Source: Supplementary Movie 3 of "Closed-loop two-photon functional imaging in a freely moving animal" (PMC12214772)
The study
The authors build a two-photon microscope that tracks one neuron in real time while imaging the volume around it, and use it to record neural activity in unrestrained, crawling Drosophila larvae.

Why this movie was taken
It condenses one recording of a second-instar larva into an average crawling stride. R36G02-Gal4 drives GCaMP6f (green, brighter when calcium rises) and mCherry (red, calcium-insensitive control) in ventral nerve cord interneurons, including A27h and M neurons. Images are motion-corrected, projected along z and averaged over 42 forward or 9 backward strides, as labelled. Two panels show the same region in false colour: the left (blue-green-yellow) is probably GCaMP6f and the right (purple-orange-yellow) mCherry. Anterior is up. The printed φ is stride phase in degrees, not time; 0 is when the brain moves fastest in the direction of travel, and one step is 15 degrees. The sequence repeats. Teal and red arrows in some frames are added annotations. Scale bar 80 µm.

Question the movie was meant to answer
Does the signal in each channel change over the stride, where in the nerve cord, and how do forward and backward crawling compare?

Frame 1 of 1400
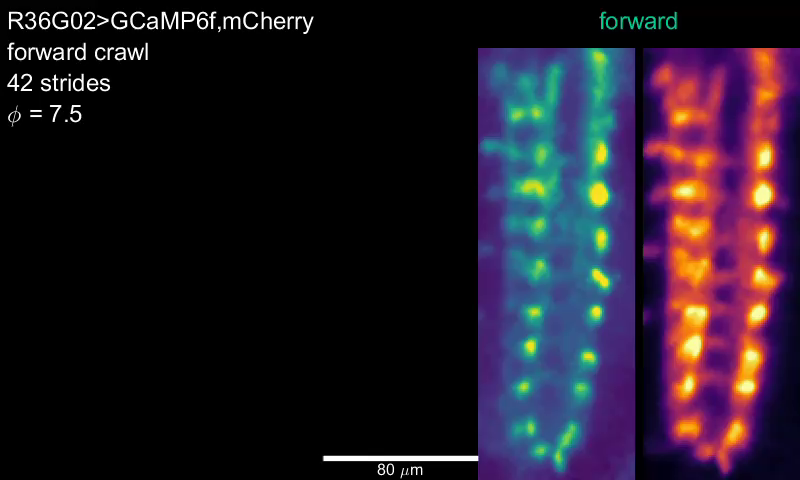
The larval ventral nerve cord drives crawling with a chain of similar segmental circuits. R36G02 interneurons repeat along it here as two rows of bright spots, probably cell bodies or dense neurite clusters, joined by fainter processes that cross the midline and converging at the posterior tip. From other work, a forward stride is a wave of motor activity travelling from tail to head, while a backward stride reverses it. A27h neurons excite motor neurons in their own segment and recruit inhibition that holds back the next segment anterior, helping to time forward waves; they are reported to be active in forward but not backward crawling. The driver also labels M neurons, so this signal mixes cell types. The experiment asks whether calcium follows these waves in a freely crawling animal, with mCherry revealing changes due to movement or focus.

At φ = 7.5°, the animal is just past peak forward brain speed. GCaMP6f is strongest in several anterior and middle segments on one side, but mCherry is also bright at most of these sites. The asymmetry could therefore reflect expression, depth or tilt as much as calcium. One phase cannot reveal a wave; GCaMP6f must change with phase without a matching mCherry change.

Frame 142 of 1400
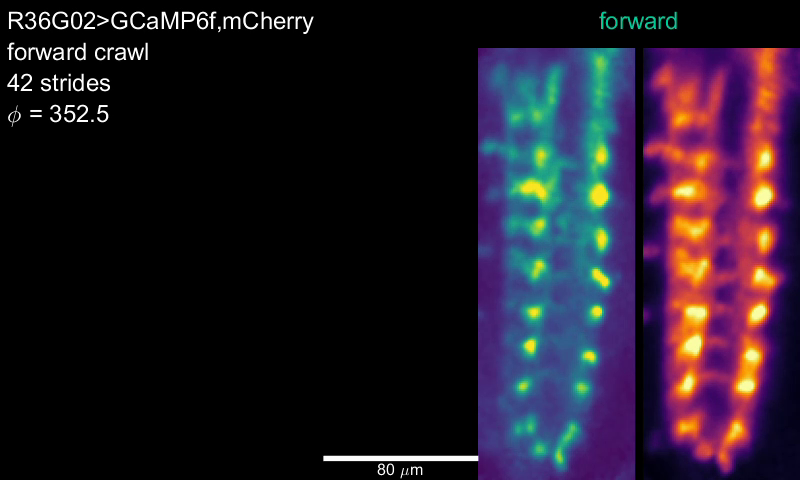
Over one forward stride, a calcium wave travels through the R36G02 interneurons from tail toward head, as expected for the forward motor wave. The cord is relatively quiet at φ = 67.5°. Processes crossing the midline in posterior segments then brighten by 127.5°, and more segments join by 172.5°. Middle segments peak near 232.5°, and those farther forward follow by 292.5° while the posterior crossings fade. By 352.5° most midline signal has gone, leaving GCaMP6f strongest in anterior-middle clusters as the brain nears peak forward speed.

mCherry keeps nearly the same pattern, with only slight blurring near 292.5°, so movement cannot easily explain the sequence. Each segment probably excites its neurons in turn, with A27h a candidate contributor, although M neurons may contribute too. The persistent spots probably combine expression level with slow calcium decay.

A longitudinal anterior process also flares near 232.5°, ahead of the segmental wave, suggesting separately timed input or output.

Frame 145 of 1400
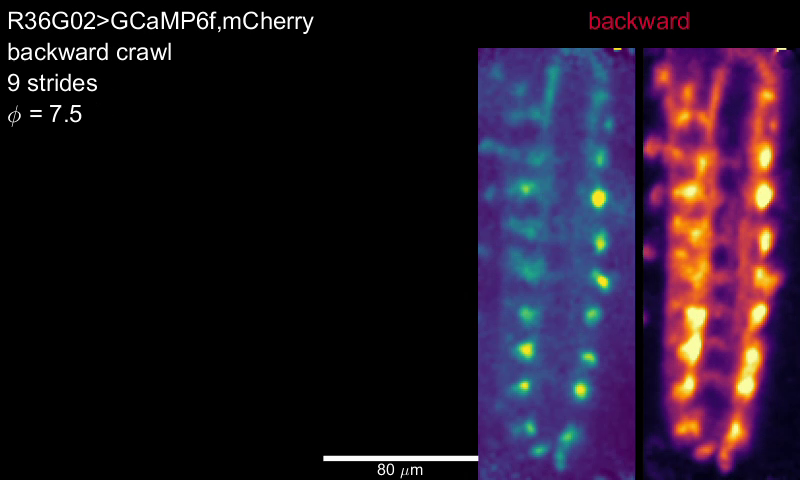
When the larva crawls backward, the R36G02 interneurons near peak brain speed hold less calcium in the anterior and middle cord than they did at nearly the same phase of the forward stride. This is a switch to a separate average, not a change within one stride.

GCaMP6f has dropped in the anterior longitudinal processes and in the anterior-middle clusters, especially on one side. mCherry there is about as bright and its layout is nearly unchanged, so lost focus or expression cannot easily explain the drop. The posterior clusters keep their GCaMP6f signal, and one pair near the tail is slightly brighter than before.

Forward crawling ends its wave in anterior segments at this phase, so their dimness here fits the absence of that wave. A27h falling silent could contribute, as could M neurons active at a different phase. The remaining spots mostly match bright mCherry sites, so they may be baseline. Only later phases can show whether a reversed wave exists, and nine strides make a noisier average.

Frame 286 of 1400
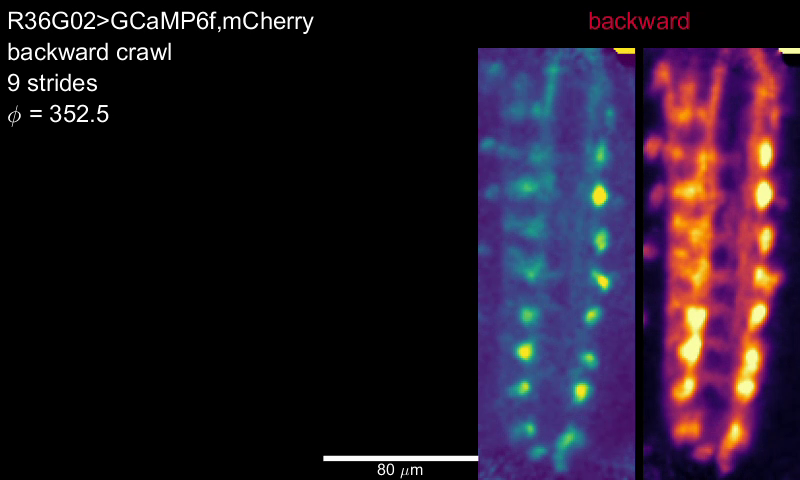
During backward crawling, a calcium wave travels through the R36G02 interneurons from head toward tail, the reverse of the forward wave. GCaMP6f rises first in an anterior-middle segment by φ = 67.5°, and this strengthens by 127.5°. The next segments back join by 172.5°, mid-cord ones peak near 232.5°, and tail-ward clusters brighten by 292.5°. By 352.5° the cord is back near its starting state, so the dim anterior cord seen earlier reflects a pause between waves and the remaining spots are probably baseline.

mCherry keeps its layout but blurs at 127.5° and 292.5°, and it dims in the outer parts of some clusters near 127.5–157.5°. Those changes do not march along the cord, so motion cannot easily account for an ordered wave.

If A27h is silent in backward crawling, as reported in isolated cords (PMC4829418), M neurons probably carry much of this wave. Consistent with a different mix of active cells, the outer parts of the lateral clusters dominate here, with only patchy midline signal in middle segments.

The anterior longitudinal process flares again, bright from about 127.5° to 217.5° with its maximum near 142.5°, so its activity is not specific to forward crawling.

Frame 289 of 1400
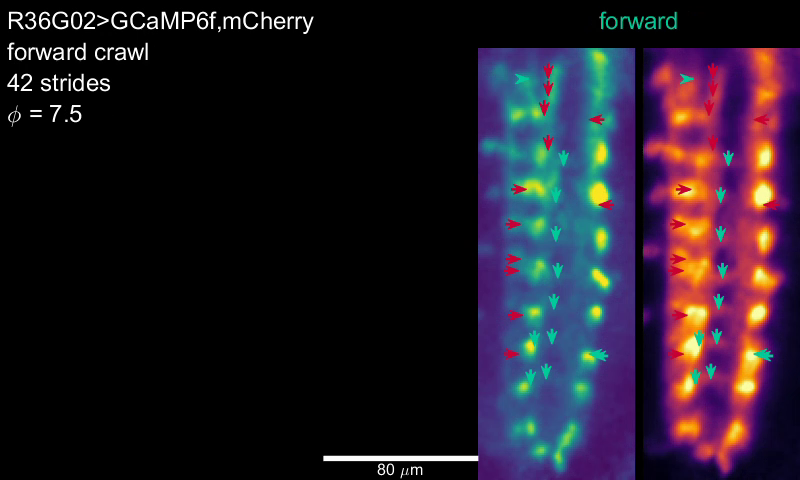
The R36G02 network again carries more anterior calcium near peak forward brain speed than it did at the end of the backward stride. This is a switch between averages, not a transition made by the animal. GCaMP6f is higher in the anterior longitudinal tracts and anterior-middle clusters, while mCherry keeps nearly the same layout. This fits calcium from a forward wave that is just reaching the head end.

The added arrows suggest two sets of sites within the driver pattern. Teal arrows, matching the forward label, mostly follow the midline crossings, with a few at the inner edges of clusters near the tail. Red ones, matching the backward label, mostly mark the outer edges of the lateral clusters, probably more lateral cell bodies, and an anterior longitudinal process. They probably indicate direction-preferring activity. A27h sends its axon toward the midline (PMC4829418), so it could supply the crossings, and M neurons some red sites, but the arrows do not name cells. The crossings are dim now, consistent with their earlier fading in the forward stride. Because the longitudinal process flared in both directions, a red mark there would suggest a bias rather than exclusivity.

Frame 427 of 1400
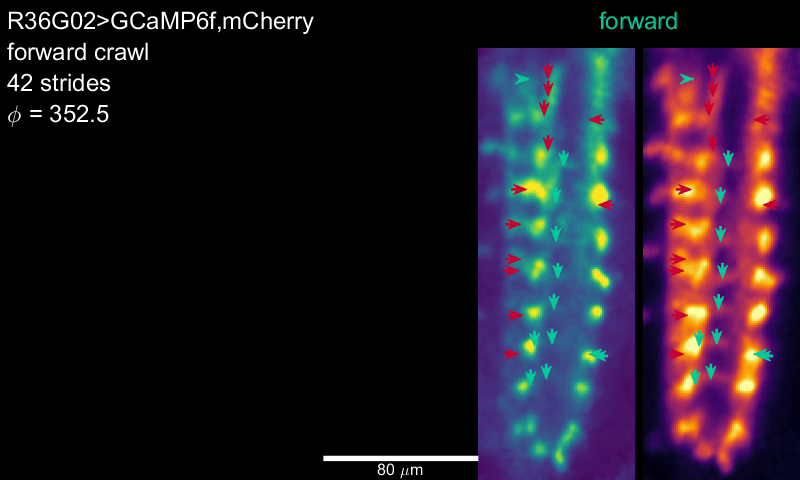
The forward wave climbs the R36G02 chain again, but this is a replay of the same 42-stride average, so it adds no independent evidence. The arrows do let us follow particular sites. GCaMP6f rises at the rearmost teal-marked crossings by φ = 112.5°, spreads through the posterior series by 172.5° and reaches the middle crossings near 232.5°. By 292.5° the posterior crossings have faded and activity lies farther forward, before the midline quiets by 352.5°. mCherry at the crossings stays faint and nearly constant. Segments therefore activate one after another, as expected if A27h contributes to these crossings, although the signal cannot identify the cells. Each crossing stays above half of its rise for roughly a third of the stride, so several neighbouring segments hold calcium together as the wave passes.

The red-marked anterior longitudinal process flares strongly near 232.5°, while the segmental wave is still in the middle cord, and fades by 292.5°. Red therefore cannot mean silent in forward crawling here. This process may carry descending input or a copy of activity to anterior circuits, but the direction of signalling is unresolved.

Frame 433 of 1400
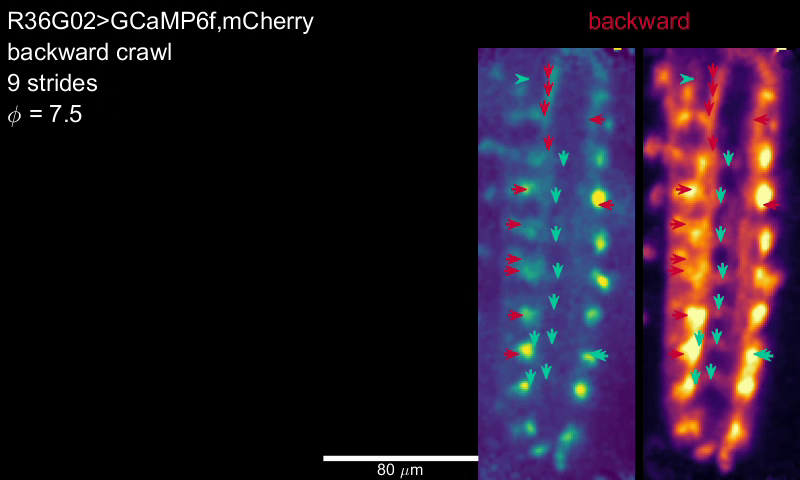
The R36G02 neurons again hold little anterior calcium near peak backward brain speed, in a return to the same nine-stride average rather than a change the animal made or a new test.

The arrows add one point: most red-marked lateral clusters in the anterior and middle cord are dim now, as is the anterior longitudinal process. If red marks backward-preferring sites, the preference must come from activity at other phases, consistent with the head-to-tail wave that later sweeps through. The rearmost red-marked cluster stays bright, perhaps as residual calcium from the wave's tail-ward end, though mCherry is also strong there. The teal-marked crossings are quiet in both averages at this phase, so they cannot yet distinguish the directions.

One earlier reading needs tightening: at the far anterior end of one tract, mCherry narrows and changes shape, so tissue position may contribute to the GCaMP6f drop there. On the opposite side mCherry is as bright or brighter, making lower calcium the better explanation.

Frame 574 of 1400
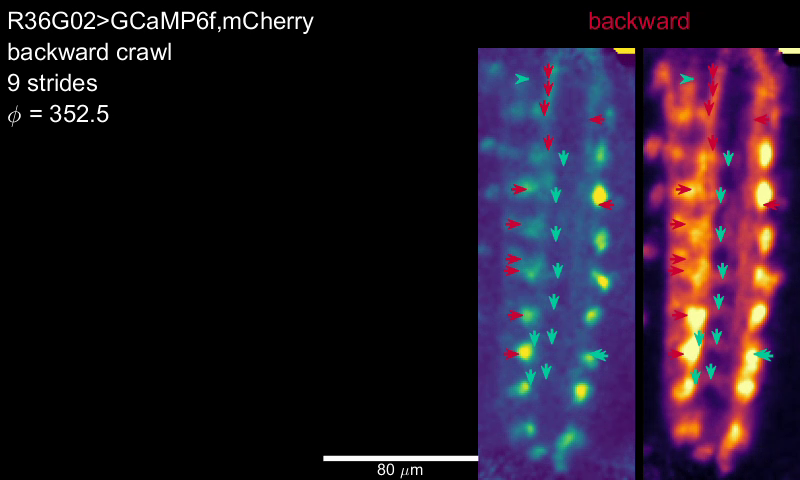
The backward wave again passes through the R36G02 chain from head to tail, in a replay of the same nine-stride average, and the arrows now show which sites carry it. GCaMP6f rises at the anterior-middle red-marked lateral cluster by φ = 67.5°, extends to the next one back by 172.5°, peaks at the middle pair near 232.5° and reaches the posterior clusters by 292.5°. mCherry there does not travel. The teal-marked crossings get only patchy signal, mainly mid-cord near 172.5°, unlike their orderly forward sequence. This supports different neurites, probably different cells, serving each direction, with A27h quiet and M neurons candidates for the lateral sites.

The rearmost red-marked cluster dims by 127.5° and recovers by 292.5°. The dip alone does not prove calcium decay, because other tail-ward clusters dim together then and mCherry falls at the cluster's outer edge. The recovery is stronger evidence of calcium, since GCaMP6f then rises well above its starting level while mCherry only returns to its own.

The first cluster begins to rise before the longitudinal process reaches full strength, but both surge together between 112.5° and 142.5°, so timing does not show which drives the other. At 127.5°, diffuse brightening beyond the cord and blurred mCherry suggest a motion contribution.

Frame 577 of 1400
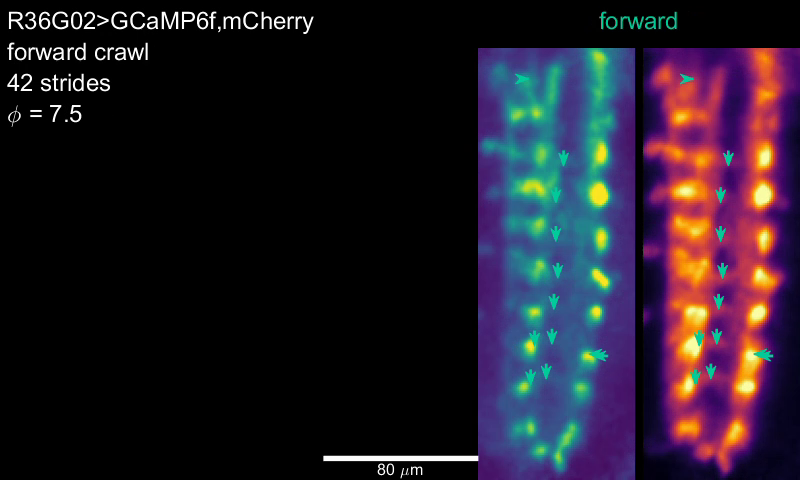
The R36G02 neurons are shown again near peak forward brain speed, in a return to the 42-stride average rather than a reversal by the larva. Comparing the two averages shows opposite gradients: GCaMP6f is higher in the anterior tracts and anterior-middle clusters after forward strides, while the cluster near the tail opposite the formerly red-marked row is brighter after backward ones. mCherry keeps its bright sites, although the lateral bands are sharper here and the far anterior tract is wider, so position may contribute there. Each wave probably leaves slowly decaying calcium at the end it reached last, the head going forward and the tail going backward.

Only teal marks remain, apparently isolating forward-preferring sites. Most crossings are quiet, as expected between waves, but a teal-marked posterior lateral cluster is brighter than in the backward average, so forward-biased activity may not be confined to the midline.

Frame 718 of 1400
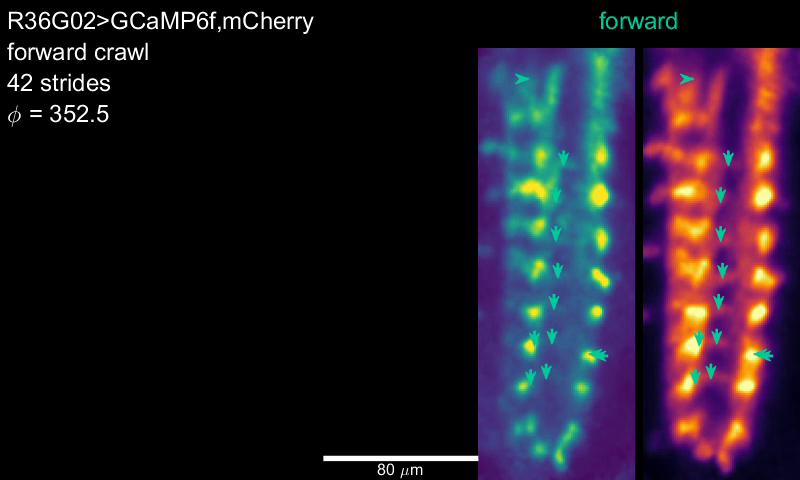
The forward wave runs up the R36G02 chain again, in a replay of the same 42-stride average. GCaMP6f appears at the posterior teal-marked crossings by φ = 127.5°, spreads by 172.5°, peaks mid-cord near 232.5° and moves farther forward by 292.5°. An anterior-middle lateral cluster is brightest near 352.5°, with only faint signal left at the foremost crossings. That cluster was weaker at 7.5° and dim by 67.5°, supporting calcium decay after the wave's arrival. Its mCherry changes little.

Lateral clusters beside the active crossings also brighten, mostly in their inner parts; in most segments the outer edges change less. Forward activity therefore seems to involve the crossings and more medial cells, which fits A27h, whose axon runs toward the midline (PMC4829418). The outer edges may belong to other cells, perhaps M neurons, that take less part in this direction.

The wave does not stop at that cluster. Around the foremost teal mark, GCaMP6f rises from 337.5° and peaks near 37.5° of the next stride, nearly doubling while mCherry there is almost flat. Calcium thus reaches the front of the imaged cord after the brain has passed its peak speed, and well after the longitudinal process flares.

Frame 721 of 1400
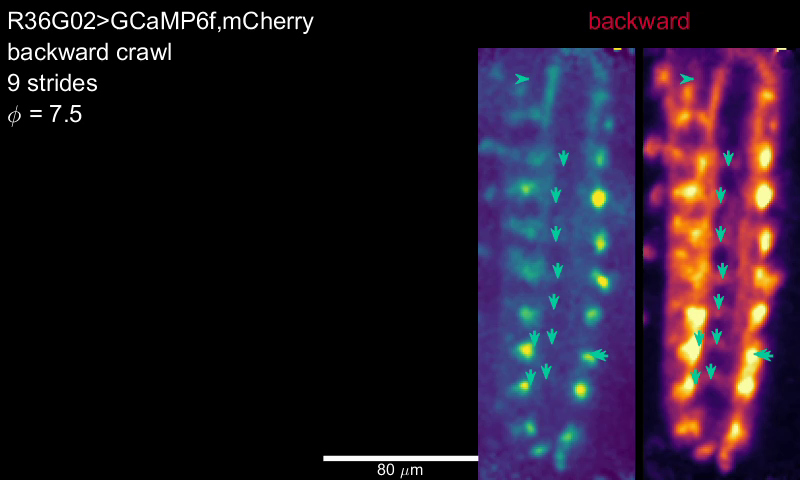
The R36G02 neurons again hold little anterior calcium near peak backward brain speed, but this is a return to the nine-stride average, not a reversal by the larva or a new test. GCaMP6f is lower in both anterior longitudinal tracts, the anterior-middle clusters and the diffuse neuropil between the rows.

The teal marks highlight a local contrast near the tail. The teal-marked posterior lateral cluster is dimmer than at the end of the forward stride, while its unmarked neighbour one segment back is brighter, although mCherry stays strong at both. A general loss of focus would not easily produce opposite changes in adjacent segments, so differing calcium histories are more likely: the backward wave has just ended near the tail, and the marked site probably favours forward strides.

The teal-marked crossings are quiet in both averages here, so their forward bias rests on later phases. At the far anterior end, mCherry again narrows and bends, leaving tissue position a possible contributor there.

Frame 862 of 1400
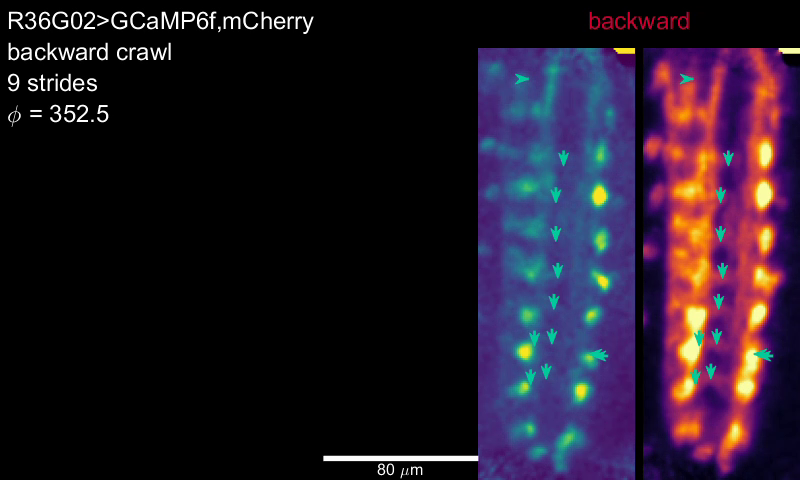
The backward wave sweeps the R36G02 chain from head to tail once more, in a replay of the same nine-stride average, and the teal marks now show what it leaves out. GCaMP6f rises in the anterior-middle lateral cluster by φ = 67.5°, involves the next segment back by 172.5°, moves to mid-cord by 232.5° and reaches posterior clusters by 292.5°, before fading by 352.5°. The posterior teal-marked crossings stay dim even as lateral clusters beside them light up: they rise only about a fifth to a third as much as in forward strides, and some of that may be light spread from the clusters. The wave thus reaches those segments without strongly engaging the crossings. Only mid-cord crossings show clearer, patchy signal, near 172.5° and 232.5°. This fits A27h being quiet and other cells, perhaps M neurons, carrying the wave.

The foremost teal-marked site also stays dim while the nearby longitudinal process flares at 127.5–172.5°, so the two are probably separate neurites.

The teal-marked posterior lateral cluster brightens near 292.5°, so any forward preference there is partial. Its mCherry sits at the top of the display range throughout and cannot serve as a test of motion at this site.

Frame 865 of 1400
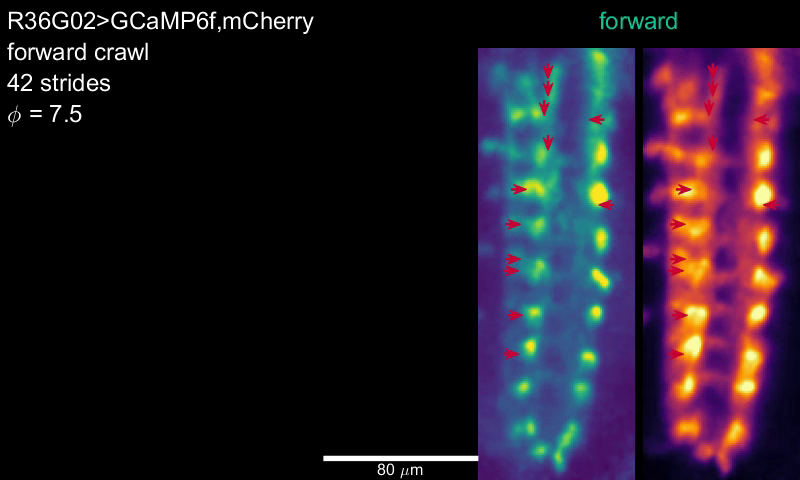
The R36G02 neurons again carry more anterior calcium near peak forward brain speed, in a return to the 42-stride average rather than a reversal by the larva. The new point comes from the red marks, now shown alone. In the anterior and middle cord the extra GCaMP6f lies mainly in the inner parts of the marked clusters, about twice as bright as at the end of the backward stride. The red-marked outer edges differ much less, and those of the two rear marked clusters are dimmer than after backward strides. mCherry differs far less. The inner cells probably still hold calcium from the forward wave, while the rear outer cells held calcium from the backward wave that had just reached the tail. If red means backward-preferring, most of that preference must lie in the size or timing of the later response.

The anterior longitudinal process has clearly more GCaMP6f than in the backward frame although its mCherry is dimmer. A change in tissue position or depth should move both signals the same way, so its calcium is probably higher after forward strides despite its red mark.

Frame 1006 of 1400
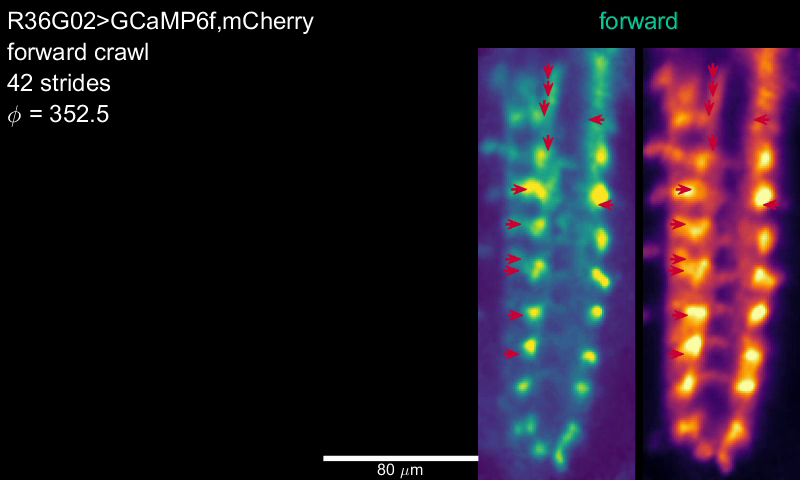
The forward wave recruits red-marked clusters as well as forward-marked crossings, in a replay of the same 42-stride average. Most are dim at φ = 67.5–127.5°. GCaMP6f then rises in the rear ones by 172.5° and the middle ones by 232.5°, and reaches the anterior-middle cluster at 292.5–352.5°. Most of this rise lies in the inner part of each cluster; the red-marked outer edges rise only about one-sixth to two-thirds as much as in backward strides. mCherry does not follow the order, so neural calcium is the better explanation. Red marks therefore probably indicate a difference in response size, and each cluster may place forward-active inner cells beside backward-biased outer ones, perhaps A27h and M neurons.

The anterior longitudinal process begins to brighten at 172.5°, peaks at 232.5° and has faded by 292.5°, before the neighbouring anterior-middle cluster peaks. Its mCherry also rises, by roughly a quarter, so tissue movement contributes, but the larger GCaMP6f rise still supports a calcium event separate from the segmental wave's arrival.

A small spot beside the red mark on the opposite anterior tract is visible at 67.5–172.5° and lost later. mCherry follows the same course there, so tissue movement is the likely explanation.

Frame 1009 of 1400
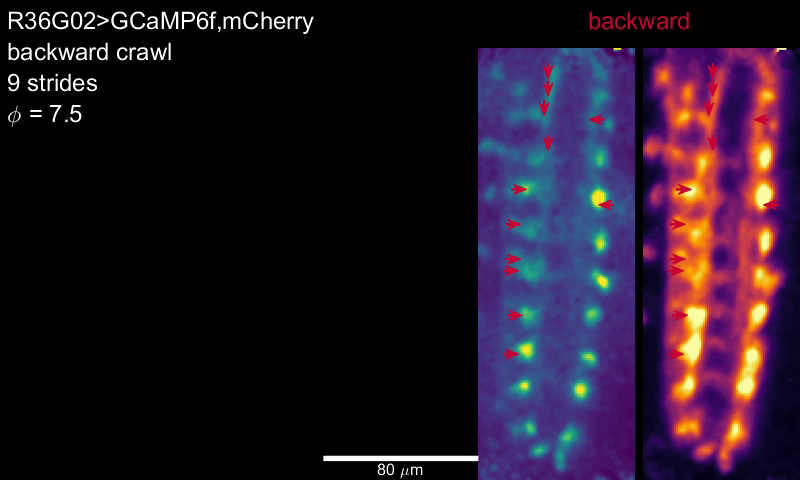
The R36G02 neurons are again between backward waves, with little calcium in the anterior and middle cord; this is a return to the nine-stride average, not a reversal by the larva. With only red marks shown, the marked clusters in these regions hold less GCaMP6f than at the end of the forward stride, mainly because their inner parts have dimmed; the red-marked outer edges change less. The rearmost stays bright, and its outer edge is brighter than after forward strides. Being backward-biased therefore does not mean being active throughout backward crawling: these sites probably respond briefly as the wave passes.

In the anterior longitudinal process, GCaMP6f is faint although its mCherry is brighter and sharper than in the forward frame. Better positioning would have raised both signals, so lower calcium here is more convincing than the raw GCaMP6f alone suggests, and fits a process at rest before its flare.

The small spot beside the red mark on the opposite tract is visible again in both channels as that tract narrows, strengthening tissue position, rather than calcium, as the explanation for its earlier loss.

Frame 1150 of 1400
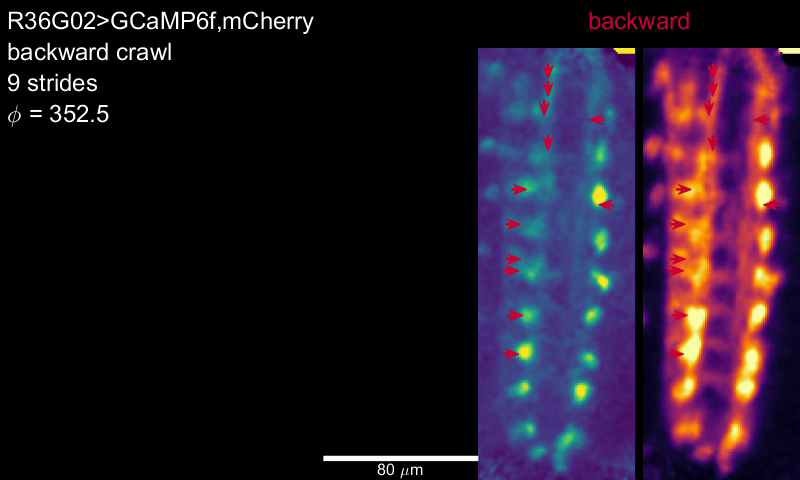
The backward wave passes through the red-marked lateral clusters as overlapping pulses, in a replay of the same nine-stride average. GCaMP6f is strong in the anterior-middle cluster by φ = 127.5°, the next one back joins at 172.5° while the first is still active, the mid-cord pair peaks at 232.5°, and the rear two brighten by 292.5°. Neighbouring segments are therefore probably co-active briefly before the leading one falls quiet, although averaging and slow calcium decay can widen the overlap. At 127.5°, mCherry blurs and dims at the first cluster just as GCaMP6f rises, so calcium is the better explanation there.

The anterior longitudinal process brightens along most of its length by 127.5–142.5°. Its rear part then fades first, back near baseline by 232.5° while the anterior tip is still bright, and all of it is quiet by 352.5°. Its forward flare came later, peaking near 232.5° rather than 142.5°, and was somewhat briefer, so its red mark may reflect timing, size or duration. Timing that varies across nine strides could also broaden it. Its partner tract brightens only patchily, with shifting mCherry, so symmetry remains uncertain.

